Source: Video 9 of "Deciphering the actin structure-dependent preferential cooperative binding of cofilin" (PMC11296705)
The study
The authors use HS-AFM on purified proteins, plus analysis of published actin structures, to ask how the helical twist of actin filaments relates to binding of the actin-severing protein cofilin, and whether nucleotide state and surface attachment matter.

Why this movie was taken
It is the ADP condition in a set comparing nucleotides and attachment strengths. Rabbit skeletal actin filaments lie loosely attached on a weakly positively charged lipid membrane (DPPC/DPTAP 90/10 wt%) in buffer with 300 nM human cofilin 1, 1 mM ADP, hexokinase and glucose. There are no cells and no fluorescent labels: the single-panel image is surface topography in a black-orange-white scale (brighter presumably means taller). The authors tell bare from cofilin-bound stretches by the height of the crossover peaks along a filament and the spacing between them (half helical pitch, about 36 nm in canonical bare actin). Imaged at 2 frames per second; printed time is seconds after cofilin addition (182.0 to 292.5 s). Scale bar 25 nm.

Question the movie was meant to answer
With ADP present and loose attachment, does cofilin bind the filaments, and how do peak height, crossover spacing and the filaments themselves change over time, if at all?

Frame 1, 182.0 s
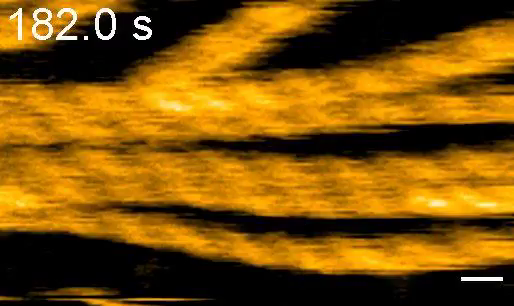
These are ADP-actin filaments, two strands of subunits wound in a right-handed long-pitch helix, lying side by side on a weakly charged membrane that leaves them some freedom to move and twist. From other work, cofilin binds ADP-actin much better than ATP- or ADP-Pi-actin, wedges between neighbouring subunits along a strand, and overtwists the filament, shortening the half pitch from about 36 nm to roughly 27 nm. Binding is cooperative, so cofilin gathers in clusters, and filaments tend to sever near boundaries with bare actin. Hexokinase and glucose consume residual ATP, holding the ADP state. The experiment asks whether clusters form and spread here, and whether the filaments then break.

Three minutes after cofilin addition, the filaments are mostly long and continuous, converging into close-packed bundles and splaying apart, with no obvious break within them. Most of their length is of modest, fairly even height, consistent with largely bare actin, but two places stand taller. Along the lower middle filaments, two tall peaks sit about 29 nm apart, closer than canonical crossovers, so they are probably a small cofilin cluster. The tall peaks where filaments meet have similarly short spacing, but overlap could also raise them. One frame cannot separate these.

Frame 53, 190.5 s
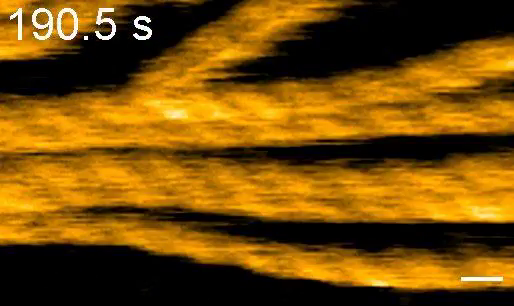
The filaments hold together over these eight seconds, and cofilin has not visibly spread along them. Tall peaks keep returning at the same two places, along the lower edge of the middle bundle and where filaments meet. This persistence makes a stable local feature more likely than scan noise, but does not exclude overlap at the junction. The pair on the middle bundle shifts and flickers, and only one peak is clear at 190.5 s. That is no firm evidence of cofilin leaving: a filament rolling or sliding on its loose attachments could move its crests similarly, and motion or poor tip tracking blurs the crests around 188 s.

The lowest filament shows similar freedom, its right-hand part flexing outward by several nanometres without breaking. A brief tall spot on it is too transient to call new binding. If the persistent peaks are cofilin clusters, their growth is probably limited by slow binding at 300 nM, or by neighbouring filaments restricting access or twist.

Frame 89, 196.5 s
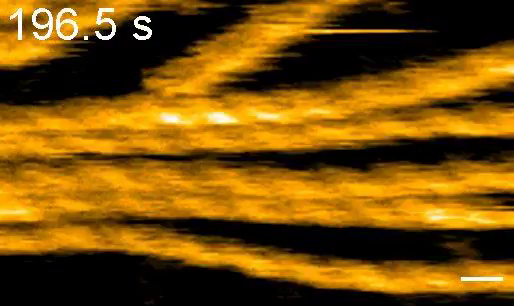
The filament running through the upper junction now shows a regular row of tall crests, which strengthens the case for a bound cofilin cluster there. By 196.5 s at least three crests, and probably a weaker fourth, line up about 28-31 nm apart and continue past the point where the oblique filament joins. Simple overlap, which the first note left open, would not readily give such even, shortened spacing. Three crests were already resolved at 191.5 s and dimmed in between, so their clarity now is not proof that the cluster grew.

In the middle bundle, the lower filament again carries a pair of crests about 28 nm apart in the clearest views, so its earlier loss of one crest was probably motion or tracking rather than cofilin leaving. From about 193 s a narrow gap intermittently opens between this stretch and its neighbour, suggesting that the loosely held filaments are separating laterally. Whether cofilin's overtwisting drives this is a guess. No filament visibly severs.

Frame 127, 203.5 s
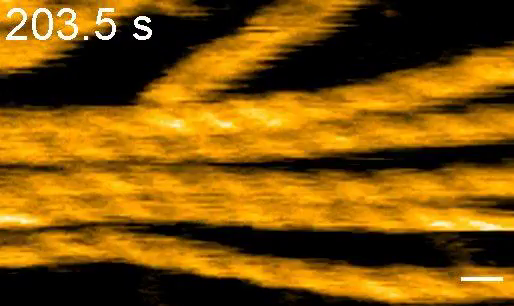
The cofilin-bound stretches appear to hold their ground: over seven seconds neither visibly spreads, and no filament breaks. At the junction, the same three crests keep roughly 30 nm spacing, although they are lower by 203.5 s. Cofilin leaving should let the helix relax toward 36 nm, so the dimming more likely reflects a small roll of the filament or tip tracking. The weak fourth crest remains uncertain.

The first note's count of two tall sites was incomplete. The lower middle filament also carries a persistent tall spot at its left end, roughly 250 nm from the crest pair. This could be a second, separately nucleated cluster with mostly bare actin between, but only one crest is in view, so its spacing cannot be checked.

The crest pair stays closely spaced while varying in shape. The gap beside it comes and goes without lengthening, weakening the idea of progressive separation. The filaments shift by several nanometres, partly perhaps through scan drift.

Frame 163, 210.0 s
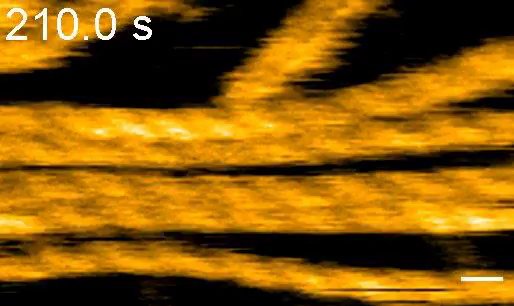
The cofilin cluster at the upper junction now appears to be growing. Three crests hold nearly the same places from 203.5 to 207 s, but the one on the splaying side, until now the lowest, rises to match the other two at 204-207 s, as if binding there is filling in. All three dim around 208 s. A fourth then stands up at 209 s and a weaker fifth at 210 s, both on the side away from where the bundle splays. Most spacings are about 25-27 nm, as expected if newly bound cofilin overtwists the adjoining bare helix. One-sided growth would fit the pointed-end preference seen in earlier HS-AFM (PMC4337605), although others describe symmetric growth (PMC10949937), and polarity is unknown here; two frames make this provisional.

The oblique filament comes away from the bundle by 204.5 s, exposing a free end that jumps between positions within single scans and rests about 45 nm further along by 210 s. The crests persist while it is away, so overlap did not create them. This end may be a severed tip or one that had simply rested on the bundle; no break was seen. The middle bundle's tall sites show no clear spread.

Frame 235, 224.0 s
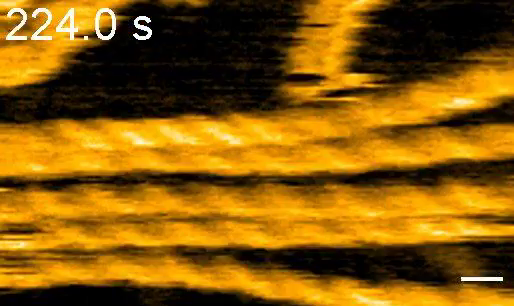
The cofilin cluster in the upper bundle gains real ground. Both added crests fade around 210.5-211 s, but the fourth is present in every view from 211.5 s and the fifth from 214 s, so the growth proposed in the last note was not a scan fluctuation. By 224 s five oblique crests stand in a row at about 25-29 nm, a continuous overtwisted stretch roughly 105 nm long, and they stand further above the bare filament than the first crests did at the start. Neighbouring filaments show lower, more widely spaced crests, near 33-35 nm where resolvable, as expected for largely bare actin. No sixth crest is established at either end, so spreading has paused or is too slow to see. Crest-to-crest flicker probably reflects small rolls.

The oblique filament's end jumps widely at 212 s, rests against the bundle, then swings about 40 nm further along and lies close beside it at 222-224 s, suggesting weak, reversible contact. The middle bundle's tall sites persist without clear spread. A tall spot on the upper branch at 224 s is too new to call binding. The cluster-bearing filament does not sever.

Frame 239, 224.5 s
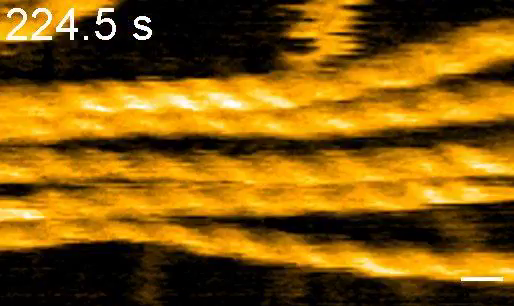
The cofilin cluster holds at five crests, and nothing visibly binds, leaves or severs in this half second. All filaments move together by about 20 nm relative to the scan window, which is a stage or scan shift rather than sliding on the membrane. The five crests keep their order and remain about 25-29 nm apart over roughly 105 nm, so the overtwisted stretch is intact. They stand out more sharply, but with no sixth crest this does not show further binding. The adjacent filament's clearest crests lie nearly 40 nm apart, still consistent with bare actin.

The isolated tall spot on the upper branch is gone, so it was probably a fluctuation. In the middle bundle, the lower filament keeps its closely spaced pair, while its upper neighbour shows one taller crest nearby, too brief so far to call binding. The oblique filament's end has ragged edges, suggesting that it moves during the scan; it lies close beside the bundle.

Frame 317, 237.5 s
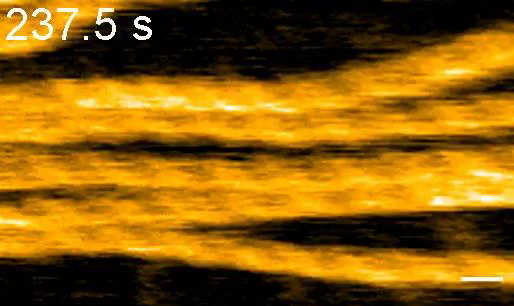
The upper bundle's cofilin cluster has stopped growing for now: it neither gains nor clearly loses ground over these 13 seconds. Its crests flicker individually, and by 237.5 s the left ones partly merge, but about five can still be traced over roughly 110 nm with no sixth at either end. Bound cofilin therefore probably stays put while the filament rolls or shifts slightly. The bare helix beyond the cluster may resist further overtwisting through its neighbours or membrane contacts, though this is a guess.

In the middle bundle, the upper filament's tall crest beside the lower pair stands in nearly every view from 224.5 s and keeps its place to within a few nanometres. It may mark a small cofilin cluster on this second filament, but its spacing cannot be checked so near the edge.

The oblique filament's end was last in view at 226 s and does not return, consistent with weak contact; detachment and swinging away are indistinguishable. The far left stretch of the middle bundle's upper filament breaks into streaks at 227 s and is continuous again by 229 s, so it was not severing; that stretch is probably held loosely.

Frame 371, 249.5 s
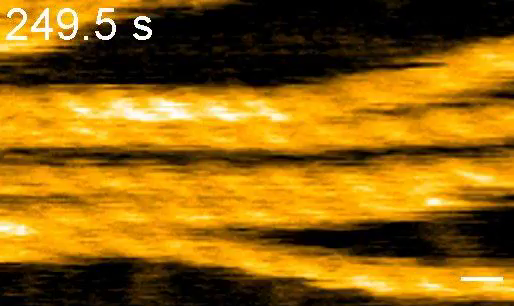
The lower filament of the middle bundle probably severs at or just beside its putative cofilin cluster. The closely spaced crest pair and continuous filament persist through 246.5 s. By 247.5 s the filament beyond the cluster has given way to a ragged gap and the outer crest is gone, while the inner one keeps its place near the new end through 249.5 s. The far tall spot on this filament and its upper neighbour's tall crest also stay where they were, so neither filament slid. Elsewhere, severing favours the half helices on either side of the boundary between cofilin-bound and bare actin (PMC4337605). The gap meets the edge of view, however, so I cannot locate the break relative to the cluster's boundary, or rule out the far part bending aside; frayed streaks there suggest a mobile end.

The upper bundle's larger cluster remains unbroken at about five crests over 105-110 nm. They look taller at 249.5 s, but without a sixth that does not show growth. The lowest filament carries a somewhat tall crest that has recurred for nearly a minute, but its neighbours lie about 36 nm away on both sides, so no overtwisted row is present there.

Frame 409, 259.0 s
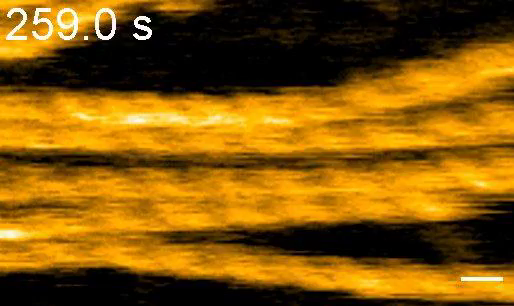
The break in the middle bundle's lower filament now looks permanent. The gap stays open throughout these ten seconds, and the missing right-hand crest never returns, making severing more likely than a brief bend or tracking loss. The far part could still have swung away out of view. The surviving crest recurs near the new end but is fainter by 259 s, so cofilin probably remains bound there. The end jitters by several nanometres without steady retreat; any subunit loss is too slow to resolve. The upper neighbour stays continuous beside it and keeps its own crest.

The larger cluster stays intact. Five crests stand clearly at 258 s, about 25-29 nm apart over roughly 110 nm, then partly merge at 259 s, too abruptly to suggest cofilin loss. With no sixth crest established, cofilin has not visibly spread, and overtwisting alone has not broken this filament. The lowest filament's tall crest persists, but the crests on either side remain about 36 nm away and lower, so no second cluster is growing there.

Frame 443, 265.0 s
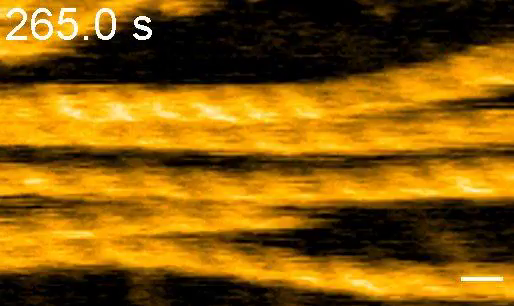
The lower filament of the middle bundle probably breaks a second time and loses the piece carrying its surviving cofilin crest. That crest stays tall through 262.0 s, and the old end is still in place at 262.5 s. At 263.5 s the terminal stretch is only a thin streak pulled away from its neighbour, as if mobile during the scan, and by 264.0 s it is gone. The end now lies roughly 80-90 nm further back, about 30 subunits lost within 1.5 s, too abrupt for ordinary loss from the end. Backward sliding alone would have carried the crest along with the end, yet no similarly tall crest lies near it; the filament's far tall spot fades too, so a smaller slide may accompany the break. The new end lies about 55 nm from where the crest stood. In earlier HS-AFM, breaks that far from a cluster were rare (PMC4337605), so cofilin may have extended further than its tall crest shows.

In the upper bundle, six crests stand about 25-30 nm apart over nearly 140 nm at 265.0 s. The newest, on the splaying side, also stood up at 260.5 and 262.0 s, so cofilin probably spreads that way too. This larger cluster still does not break.

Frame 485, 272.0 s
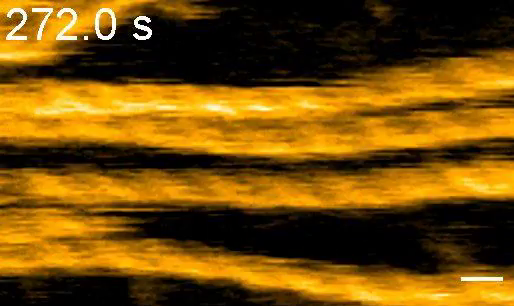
The broken lower filament of the middle bundle shortens in view by about 100 nm, mostly in one abrupt step. Its end hardly moves until 268.5 s, then draws back and jitters, a net 20-25 nm between 266 and 270.5 s. Read as subunit loss this is about two subunits per second, but the end wavers by about 10 nm from scan to scan, so the rate is rough. Reported ADP-actin barbed ends lose about 2-6 subunits per second (PMC5505869, PMC3181223), and the cofilin relative ADF speeds both ends, so the rate does not reveal polarity. From 270 s the end peels from its upper neighbour toward the lowest filament, and between 270.5 and 271.0 s it retreats some 70 nm, lying near its 272.0 s position thereafter. That is far too fast for subunit loss from the end. Another break, backward sliding or merging of the tip against the lowest filament could each explain it, and no detached piece is seen. No tall, closely spaced crests mark the lost stretch.

The sixth crest at the large cluster's splaying end recurs, more weakly at 272.0 s, which supports the last note's suggested growth. Six crests still span about 140 nm, and this filament remains unbroken. The upper neighbour of the shortening filament crosses the view, though its far left stretch is streaked around 269 s.

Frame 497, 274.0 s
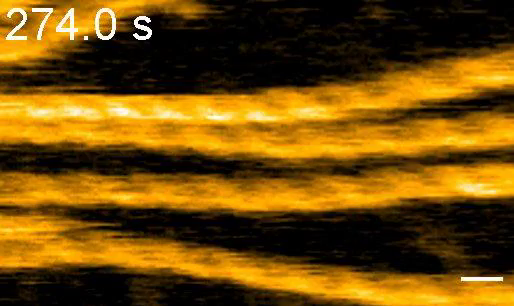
The shortened lower filament of the middle bundle now has a very mobile end. Its tip stays near its 272.0 s position through 272.5 s and presses against the lowest filament at 273.0 s. At 273.5 s it is reduced to a few streaks at the edge of view, as if moving faster than the scan, and by 274.0 s it lies beside the lowest filament again, perhaps 15-30 nm shorter. Disappearance for one scan is therefore not loss of actin, so swinging or sliding remains a strong alternative to a further break, although the earlier lost stretches have not returned. With few lateral contacts left, the stub is probably held only weakly.

In the upper bundle, the cofilin cluster's sixth crest still recurs. At the end away from the splay a seventh, of intermediate height at 272.0-273.5 s, stands clearly at 274.0 s, giving spacings of about 24-29 nm over nearly 160 nm. Its stepwise rise is what gradual filling of binding sites on the two strands would give, as seen in earlier HS-AFM (PMC4337605). The filament remains unbroken. The middle bundle's upper filament also stays continuous and keeps its tall crest.

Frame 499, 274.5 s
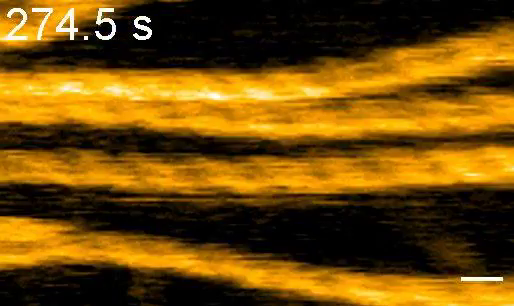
The filaments shift abruptly, but no cofilin binding, loss or new severing can be established in this half second. The upper and middle bundles move together by about 10-13 nm while the lowest filament hardly moves, widening the space beneath the middle bundle. A jump during the scan could do this, so I would not read it as the bundles pulling away across the membrane.

The large cofilin cluster keeps its crest order through the shift, and the seventh crest recurs weakly at the end away from the splay. Seven crests over roughly 160 nm, mostly 25-30 nm apart, modestly strengthen the proposed extension, and this overtwisted filament remains continuous.

The broken filament's stub no longer has a distinct tip beside the lowest filament. Given its earlier one-scan disappearance, it has probably merged against that filament or swung out of view; further shortening is possible but unproven. The middle bundle's upper filament stays intact, with its tall crest fainter and split.

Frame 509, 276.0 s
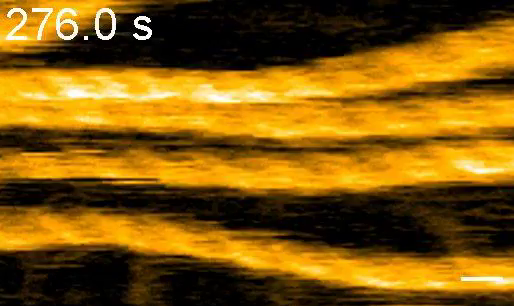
The large cofilin cluster holds its extended length, and the filament carrying it remains unbroken. Seven crests can be followed through this interval, mostly 24-30 nm apart over about 165 nm. The newest, at the end away from the splay, has now recurred for two seconds, making growth there more convincing. No eighth crest is established. The brighter, partly merged crests at 276.0 s could reflect a small roll of the filament, so they do not show extra binding.

The lowest filament has moved roughly 7-10 nm toward the middle bundle by 275.5 s, closing much of the space that opened earlier. This delayed matching shift supports a scan jump over real separation.

The middle bundle's upper filament remains continuous and its tall crest is prominent again, so cofilin probably did not leave when that crest looked faint and split. The broken filament's tip has not reappeared; whether the stub lies against the lowest filament or has left view remains unresolved.

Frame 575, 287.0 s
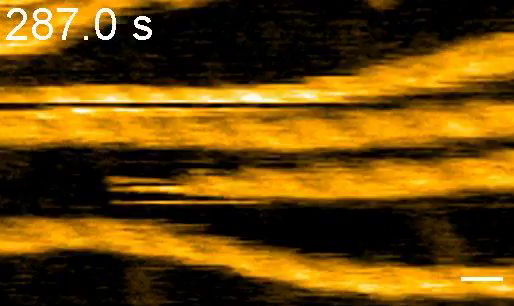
The upper filament of the middle bundle already has a free end, and it slides lengthwise rather than breaking in view. At 276.5 s a blunt end stands about 28 nm inside the view; from 277.0 to 279.5 s the filament reaches the edge again; from 280.0 s the end lies about 60 nm in and stays. The filament's long-standing tall crest at the other side vanishes exactly when the end is in view, at 276.5 s and from 280.0 s, and returns in between, as if carried out of sight. A second tall crest keeps about 40 nm from the end at each position. The whole filament has therefore moved along its axis, by roughly 37 nm and back, then by about 67 nm, near one and two half pitches; perhaps its grooves re-seat against the membrane. When and where it was cut is not seen, though streaks along this stretch from 276.0 s show it loosely held. From 280.0 s the end frays into streaks in some scans but hardly shortens. The lower filament's stub is not seen.

The large cofilin cluster still shows about seven crests over roughly 160 nm, with no convincing eighth. The dark line cutting it at 287.0 s follows the scan direction and is probably a scan jump. Its filament stays continuous, so heavy cofilin binding alone does not ensure severing.

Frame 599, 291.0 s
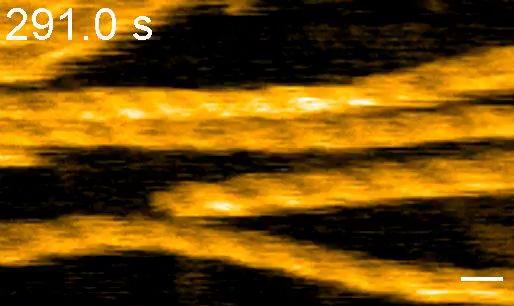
The free end of the middle bundle's upper filament settles without measurable shortening. It whips about within single scans until 289.0 s, then is imaged whole from 289.5 s as it leans toward the lowest filament, so contact there or with the membrane probably steadies it. The end varies by under 10 nm through 290.5 s; its roughly 30 nm step at 291.0 s is shared by the other filaments, so it is a field shift, not subunit loss.

The tall crest about 40 nm from the end recurs through the interval and moves with it. It may mark a little bound cofilin carried by the sliding filament, but its nearest weaker crest is about 40 nm away, so no overtwisted row is established.

The shift uncovers a filament tip beside the upper bundle, roughly 65 nm from the free end. The gap nearly equals the distance this filament slid, so the tip could be the other half of a filament cut just out of view and then drawn apart, though its origin is unseen.

The large cofilin cluster keeps about seven crests over 160 nm. Its filament is whole once the dark lines disappear, supporting a scan jump.

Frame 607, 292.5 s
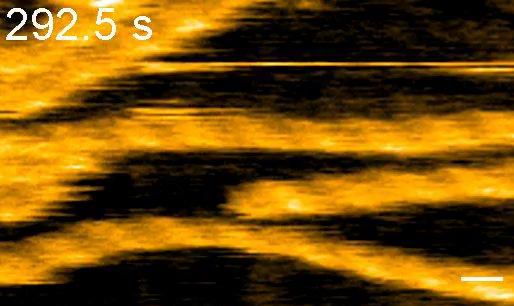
The filament carrying the large cofilin cluster is finally lost, and abruptly. At 291.5 s its tall crests still stand in a row over roughly 150 nm; by 292.0 s that row and nearly all of the bare stretch splaying beyond it are gone, while the bare neighbour stays in place and continuous. About 250 nm, some 90 subunits, leaves its place within half a second, so it came away whole or in large pieces. A short remnant of the splayed stretch still shows at the edge of view at 292.0 s, in line with thin streaks across the vacated space, as if the far part stays attached there while a freed length sweeps faster than the scan; tip artefacts could also give such lines. The filament probably severed, perhaps near a cluster boundary, but no break is seen and swinging or sliding away remains possible. Its earlier survival therefore probably reflected delay rather than protection.

At 292.5 s the middle filament's free end and the lowest filament's bend shift together by about 45 nm, a field shift rather than shortening. It brings ragged filament ends into view beside the surviving neighbour; their origin is unseen.

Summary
Cofilin wedges between ADP-actin subunits and overtwists the helix; binding favours neighbouring binding, so clusters form, and filaments often sever near their boundaries (known from other work). At 182.0 s the filaments are long, continuous and mostly bare, with a few tall, closely spaced crests that are probably small cofilin clusters. In the upper bundle, one cluster grows intermittently: two tall crests and a lower third at first, the third catching up at 204-207 s, five lasting crests from 214 s, six by 265 s and seven by 274-276 s, covering about 160 nm. Its neighbours keep lower, wider crests.

Filament loss begins elsewhere. The middle bundle's lower filament probably severs beside its small cluster between 246.5 and 247.5 s, loses another stretch by 264.0 s and a third by 271.0 s, until its tip can no longer be followed. Its upper neighbour shows a free end at 276.5 s and again from 280.0 s, but it gets there by sliding lengthwise; where it was cut is unseen. The cluster-bearing filament stays continuous until 291.5 s, then leaves its place by 292.0 s.

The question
Partly answered. Cofilin very probably binds: tall crests about 24-30 nm apart form a lengthening row (210.0, 224.0, 265.0 and 274.5 s), while bare neighbours show roughly 33-40 nm. Height and shortened pitch go together, and overtwisting spreads with the cluster. Relative to bare filament, individual crests also become taller: the third of the first three roughly triples its brightness above bare actin before 208 s, and later crests rise through intermediate levels, though without a height scale this cannot be put in nanometres. Stretches are lost abruptly (247.5, 264.0, 292.0 s), most simply by severing, but no break is caught directly and sliding is shown to happen. In the companion ATP movie, also loosely attached with 300 nM cofilin, tall crests spread and free ends appear too, so ATP in the buffer does not prevent either. In the strongly attached companion, a pair of tall crests about 27 nm apart persists for over 40 s without spreading, which fits a need for torsional freedom. A matched no-cofilin control is still needed to assign the losses to cofilin.

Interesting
1. The cluster extends first away from the splay, then at both ends, with long pauses. Earlier HS-AFM found growth mainly toward the pointed end (PMC4337605), others symmetric growth (PMC10949937). Moderately sure of growth, less of direction. Test: polarity-marked, isolated filaments at several cofilin concentrations.

2. The largest cluster's filament outlasts the lower middle filament with its two-crest cluster. A long cluster has no more boundaries than a short one, and earlier HS-AFM saw severing near boundaries whatever the cluster size (PMC4337605); side contacts may also brace it. This is a guess from two filaments. Test: measure survival against cluster length and boundary number, for single and bundled filaments.

3. The upper middle filament slides about 37 nm and back, then about 67 nm, carrying its crests and keeping its end 40 nm from the nearest tall one. These steps are near one and two half pitches, so the helix may re-seat in register against the membrane or a neighbour. Fairly sure of sliding, unsure of the cause. It warns that a newly seen end need not be a new break. Test: fiducials along filaments and a wider field.

